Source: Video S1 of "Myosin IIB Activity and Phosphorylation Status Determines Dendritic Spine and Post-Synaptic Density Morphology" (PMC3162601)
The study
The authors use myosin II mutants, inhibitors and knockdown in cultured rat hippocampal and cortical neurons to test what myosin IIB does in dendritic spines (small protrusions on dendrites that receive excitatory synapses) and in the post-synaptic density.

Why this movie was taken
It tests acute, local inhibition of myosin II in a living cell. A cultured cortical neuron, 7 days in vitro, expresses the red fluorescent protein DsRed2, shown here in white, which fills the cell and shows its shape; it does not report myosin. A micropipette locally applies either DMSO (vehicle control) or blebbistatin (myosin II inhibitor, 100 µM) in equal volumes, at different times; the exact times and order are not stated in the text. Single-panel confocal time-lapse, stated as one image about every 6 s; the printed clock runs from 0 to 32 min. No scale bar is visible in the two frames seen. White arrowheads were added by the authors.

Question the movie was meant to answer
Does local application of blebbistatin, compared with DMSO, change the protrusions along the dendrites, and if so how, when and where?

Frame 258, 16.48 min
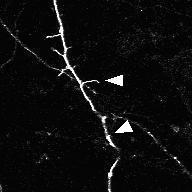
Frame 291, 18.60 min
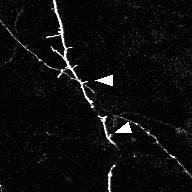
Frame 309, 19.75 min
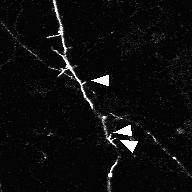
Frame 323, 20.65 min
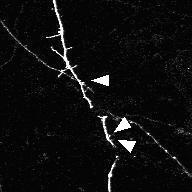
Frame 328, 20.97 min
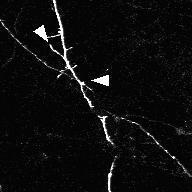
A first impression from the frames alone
Major growth bouts seem to take turns between sites, often with one protrusion shrinking as another grows. Seen: the crossing filopodium shortens at 17.19-18.60 while a protrusion emerges beyond the swelling. The branches there withdraw by 20.97 as the once-kinked filopodium begins to extend. The upper filopodium loses its outer stretch by 29.05 and withdraws further by 30.5, while the swelling filopodium grows at 28.5-29.7. The background and summary treat the bouts as independent. Inference: neighbours may compete for a limited supply of actin, assembly factors or membrane, with reduced myosin tension allowing bouts but not sustaining all at once. With so few events, chance alternation is quite possible, and the handovers overlap.

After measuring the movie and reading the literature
Growth bouts along the dendrite: no turn-taking shown
After a myosin-blocking drug was puffed onto one nerve cell, thin protrusions at six places grew and mostly shrank again, but only 3 of 8 growth bouts began while another was shrinking, no more orderly than chance.

What goes against the claim comes first: in this one cell, only 3 of 8 growth bouts began while another site was shrinking, 6 of 8 overlapped growth elsewhere, and 3 of 9 shrinkages had no growth elsewhere. The test of mechanism, an actin or membrane reporter with growth triggered at one site, cannot be run on a DsRed2 movie.

The individual events are real. After drift correction, the axon-crossing filopodium grows over frames 217-241 and withdraws over 257-316, while branches beyond the swelling grow over 249-298. Those branches decline over 307-358, as the kinked filopodium extends (320-333) and then retracts. Later the upper-left filopodium grows over 419-450 and shrinks mainly over 453-474, while the swelling filopodium grows over 436-469. So the overlaps the reader saw exist: 4 of 8 growth bouts share at least 10 frames with shrinkage elsewhere. The minutes quoted are wrong, because the clock restarts after frame 200.

These overlaps are no more common than chance. Growth coincided with shrinkage elsewhere in 94 of 205 growth frames against 85 expected (p 0.38), and co-growth was not rare (p 0.63). Removing the focus-sensitive and minor events moved both towards alternation, but not convincingly (p 0.27 each). Velocity correlations were flat in nine settings (r -0.06 to +0.01). Summed length rose and fell, from 56 to 75 to 56 to 90 px. The tests find 4 or 5 exact handovers out of 5, but usually miss 3 out of 5, so partial alternation remains possible.

Focus does not explain the main bouts: focus-sensitive regions show no step near frame 326. The right-hand protrusion and lower-branch regrowth near frames 391-407 are less certain, being close to a focus dip and a display jump. The knockdown movie shows weak positive, not negative, correlation between neighbouring regions, by a coarse measure. The control movie is dominated by brightness drift.

The simplest account, an inference, is independent transient bouts in a dendrite made more dynamic by blebbistatin (about 75%). Staggering by the three puffs is possible (14%); competition is less likely (7%). The paper already reports that blebbistatin raises both formation and loss of protrusions in five neurons, with overlapping time courses, but does not discuss turn-taking. Competition is published for neurites, spines and actin networks. Turn-taking between dendritic filopodia would be new, and is not shown here.

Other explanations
1. Bouts staggered by drug delivery: three puffs, with pipette position or diffusion setting which site responds. For: A grows across puff 1; C begins 22 frames (about 2.4 min) after puff 2; F and B regrowth about 3.6 min after puff 3. Against: A and B's first rises are scored at 215-217, at or just before the first caption (smoothing blurs onsets by a few frames); B's main growth, D and E start mid-interval; pipette position is not shown. About 14%.
2. True competition for actin, assembly factors or membrane. For: B rising as A falls, E rising as D falls. Against: co-growth in 6 of 8 bouts, 3 of 9 shrinkages without growth elsewhere, no anticorrelation beyond chance, non-conserved length. Untested here: DsRed2 reports none of the proposed resources, and no site was triggered on its own. About 7%.
3. Focus or display artefact. Display offset jumps at frame 401 and focus/brightness dips near 389, so F's onset and B's reappearance may be partly refocusing. No focus step occurs near frame 326, and A, C, D and E are real. About 4% for the whole pattern.

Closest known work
Nearest for the data: PMC3162601 (opened in passages), same cell, increased formation and retraction; it does not discuss alternation. Nearest for the idea: PMC3911915 (opened in passages) and PMC3240471 (opened), growth of one neurite branch with simultaneous withdrawal of others, modelled as tubulin competition; whole neurites, not filopodia or blebbistatin.
PMC11365941 (opened in passages): spines on one branch compete for shared resources after glutamate uncaging; spine head size, not filopodia.
PMC6586355 (opened in passages): actin networks sharing a limited pool; bead reconstitution.
PMC4381785 (opened by keyword): ArhGAP44 at actomyosin-made membrane bends limits filopodia initiation; a local rule.
Nothing matching turn-taking of dendritic filopodia under myosin II inhibition appeared in 7 searches. What would be new is that pattern, and it is not established here.

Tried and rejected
The first geodesic tracker leaked into the axon and arrowheads and was replaced by path kymographs. Arrowhead-contaminated stretches of C and D, and defocused stretches of B and F, were set to resting values by hand. The first shift test held a false C jump at about frames 366-376; corrected and rerun over 9 settings, same conclusion. My first reading that any strong alternation would be seen was narrowed by the power test. S2 tile correlations reflect intensity drift and were not used. A focus jump at the B-to-C overlap was checked and rejected.

